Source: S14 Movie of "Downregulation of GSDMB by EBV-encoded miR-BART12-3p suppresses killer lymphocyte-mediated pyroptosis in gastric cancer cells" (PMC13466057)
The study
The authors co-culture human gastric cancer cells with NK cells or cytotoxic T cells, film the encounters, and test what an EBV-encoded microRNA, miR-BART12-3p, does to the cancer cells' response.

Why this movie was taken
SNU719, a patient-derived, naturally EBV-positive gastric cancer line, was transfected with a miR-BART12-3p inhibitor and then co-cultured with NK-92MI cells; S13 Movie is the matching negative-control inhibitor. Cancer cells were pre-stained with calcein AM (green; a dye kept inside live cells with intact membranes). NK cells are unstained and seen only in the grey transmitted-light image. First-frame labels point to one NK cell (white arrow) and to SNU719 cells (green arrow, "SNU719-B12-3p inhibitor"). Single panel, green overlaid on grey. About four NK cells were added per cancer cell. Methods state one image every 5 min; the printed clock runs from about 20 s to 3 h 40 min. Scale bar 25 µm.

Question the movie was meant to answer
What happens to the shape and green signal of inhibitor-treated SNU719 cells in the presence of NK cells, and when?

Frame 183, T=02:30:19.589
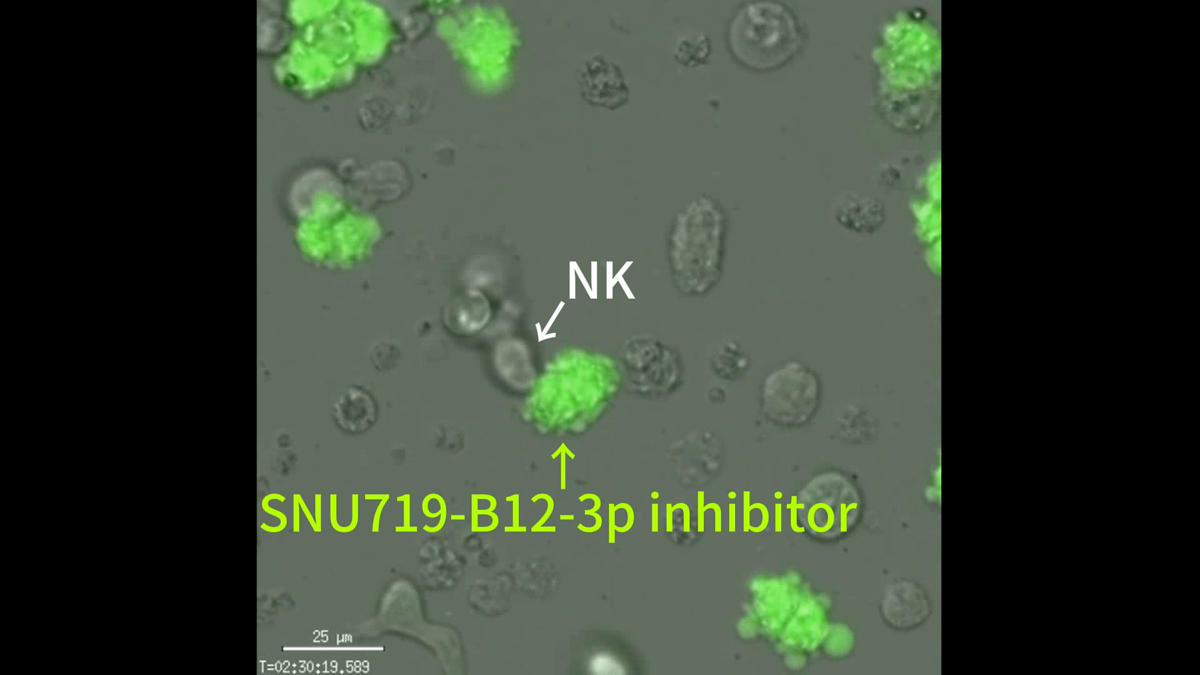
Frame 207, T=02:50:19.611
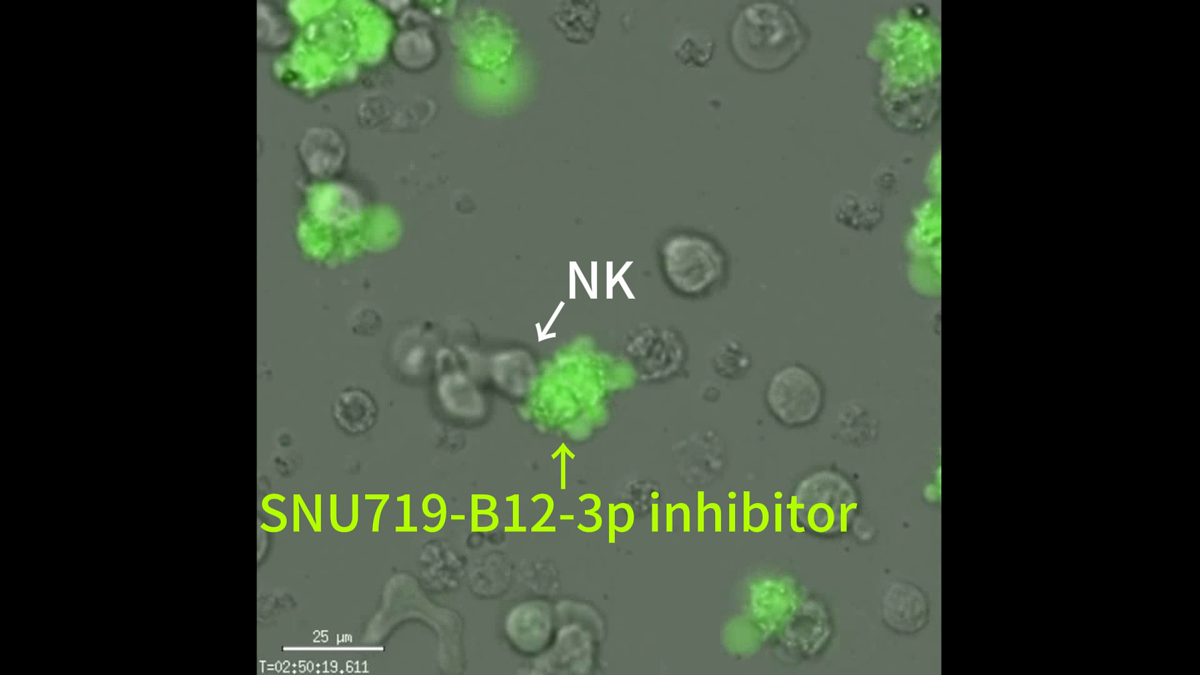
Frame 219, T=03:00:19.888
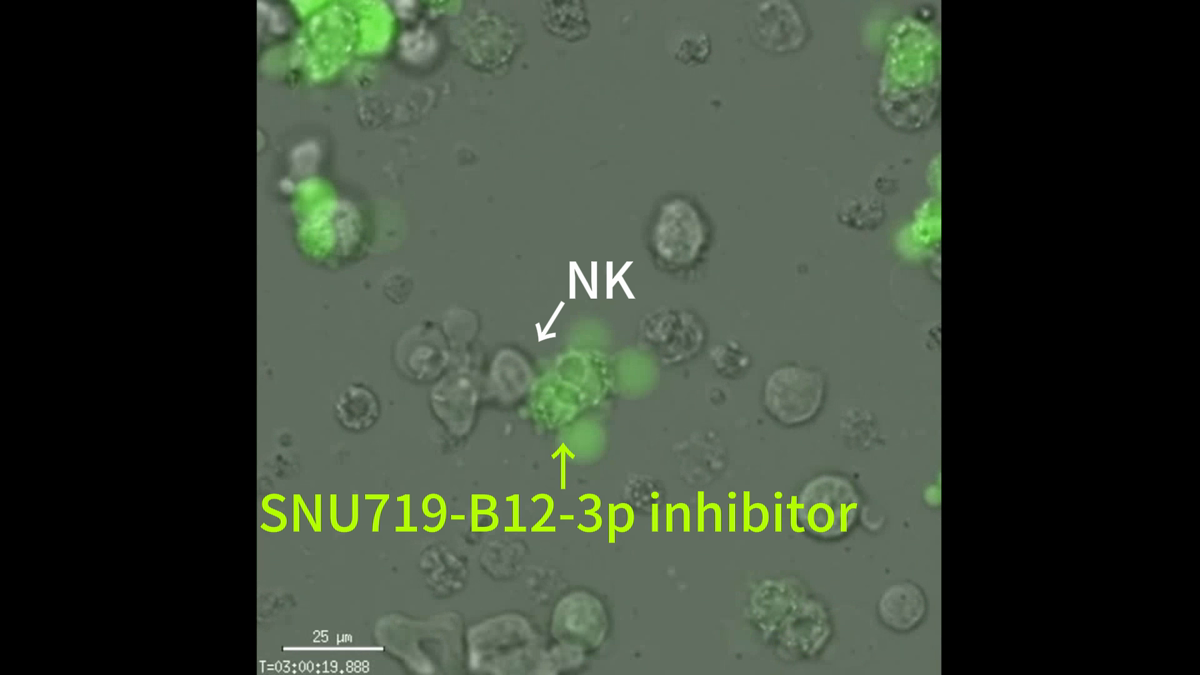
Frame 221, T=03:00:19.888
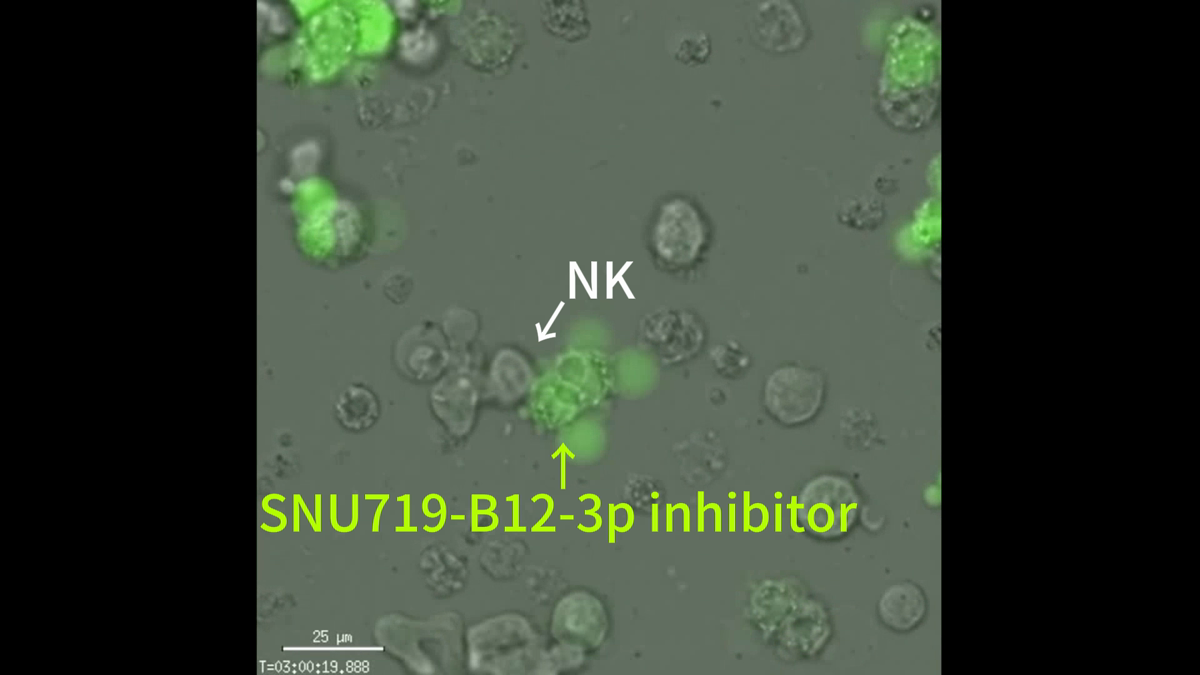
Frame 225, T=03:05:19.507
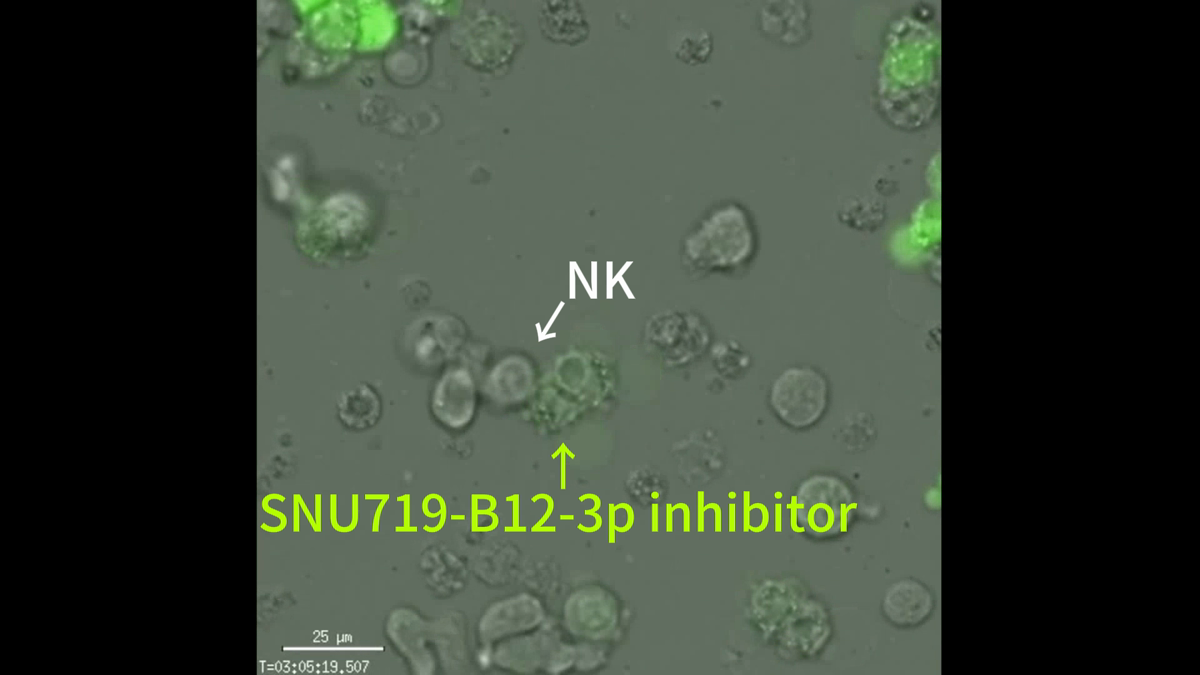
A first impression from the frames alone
Cells with and without visible NK contact balloon and leak in one late wave. Seen: after about 2 h with calcein retained, the upper-right partner balloons and empties by about 2 h 25-2 h 30 min. The lower-right partner, with no visible NK contact, empties by about 2 h 45 min. The central doublet, touched by the labelled NK cell since about 30-35 min, empties only at 3 h to 3 h 05 min. Others follow. Contact time therefore does not predict lysis order. Established: perforin/granzyme killing is normally contact-dependent, and granzymes can trigger gasdermin pores. Inference: a soluble or neighbour-to-neighbour signal, unseen earlier hits, or shared imaging/transfection stress may set the common clock.

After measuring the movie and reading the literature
One cancer-cell pair bursts without visible killer contact
In this film one pair of cancer cells that no killer cell was seen to touch swelled and burst 5 to 25 minutes before a pair held by a killer cell for two and a half hours, but a single pair cannot show why.

NK cells usually kill by touch, injecting perforin and granzymes. The source paper argues that an EBV microRNA protects gastric cancer cells by suppressing GSDMB, whose granzyme-cut fragment makes lytic pores. In S14 that microRNA is blocked and cells balloon and lose calcein. The first reader saw that contact and bursting did not match.

The tests that would give the cause (NK-free filming, transwell, labelled NK cells from before addition, perforin block) cannot be run here. What can be said is narrow. In 1 of 7 green units, the lower-right doublet, no intact NK cell touches at any filmed time point, yet the two cells empty at 160 and 175 min. Two doublets with sustained contact empty at about 175-185 min, some 135-150 min after contact. A ring measurement detects those two contacts and little at the untouched doublet, apart from passing debris. Four units cannot be scored. Three orderable units do not make a rule.

The leading reading is an early, unfilmed hit with a long lag. Both S8 cells that I followed had been touched before ballooning, one by an NK cell that left, and killer T cells show lags of 1.8 +/- 1.5 h. Bulk cleavage and LDH data show that the death depends on NK cells overall. Against it, the lag would exceed 160 min, and no NK cell lies beside the doublet at time zero.

Nearly as likely is a shared stress. Four units blebbed clearly by 10 min, including the untouched doublet and the central one about 20 min before its filmed contact. Two checks weakened this. The S13 triplet I had used as an untouched control was brushed by NK cells, and an S7 cluster of the same line stayed smooth and simply faded for 2 h 20 min. That cluster had another treatment and perhaps another light dose, so stress is not excluded. A diffusible signal is possible because such particles and vesicles are published, but no spread is seen.

Fig 6J marks the untouched doublet as pyroptotic. The passages read do not score contact or describe an NK-free imaging control. So the paper displays the event without discussing it.

This does not overturn the paper. It shows that ballooning in a co-culture film cannot be credited to contact cell by cell. The deciding film is inhibitor-treated, calcein-loaded SNU719 without NK cells at the same light dose, beside a transwell arm. I score it as a caution from one doublet.

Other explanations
1. Shared handling or imaging stress, with GSDMB or another gasdermin setting the form of death (about 35%). For: fine blebs by 10 min in touched and untouched units alike, before filmed contact in lower-right and central; no NK-free imaging control in the Methods read. An unattached NK cell becomes a swollen ghost at about 95-115 min. Against, and this lowered my first estimate: the S7 cluster, same line and dye, stays smooth and fades for 2 h 20 min without bursting, though light dose and transfection may differ and the film ends before most S14 bursts; the S13 triplet I first took as untouched was brushed by NK cells; its matching fade with NK-covered targets (both about 0.25) may just be bleaching; other NK cells in S14 stay motile.
2. Diffusible NK product or pores passed from dying cells (about 15%). For: published agents. Against: no outward spread; central is nearer the middle yet later. No secreted signal was measured.
3. Debris bodies grazing the lower-right doublet at 70-125 min, or a focus, display or staining artefact (about 10% together). Late ghosts and balloons argue against a display artefact.

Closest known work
Nearest: PMC8410835 (passages opened): killer T-cell hits add up, contact-to-death lag 1.8 +/- 1.5 h. Same: long, variable lag. Differs: T cells, apoptosis, melanoma and B-cell targets, contacts seen. New here: only that one GSDMB-restored doublet ballooned with no filmed contact.
PMC5562680 (passages opened): NK-92MI on MCF7, late then clustered deaths, states that bystander and direct killing are hard to separate.
PMC7519227 (passages opened): NK attack particles with perforin and granzyme B; none seen here.
PMC12916272 (opened): commentary on gasdermin D pores carried by vesicles to bystanders; GSDMD, no NK cells.
PMC11567556 and PMC12738901 (search results only, not opened): phototoxicity in live imaging.

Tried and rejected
S13 triplet as an untouched control: withdrawn after viewing every time point. S8 as a repeat: withdrawn, 2 of 2 cells were touched. Mid-top and upper-right as untouched: unscorable. Spike-area measure: flat although blebs are plain by eye, so uninformative. Solidity finds the late lower-right balloons (0.965 to 0.78) but not early blebs. Far-left and lower upper-right patches missed their cells; whole-region green used for far-left. Ring measure on the S13 triplet (0.02-0.32) and S7 cluster (0.00-0.26) is higher early, in line with NK cells near them. Search for calcein-photosensitised blebbing: no direct match.

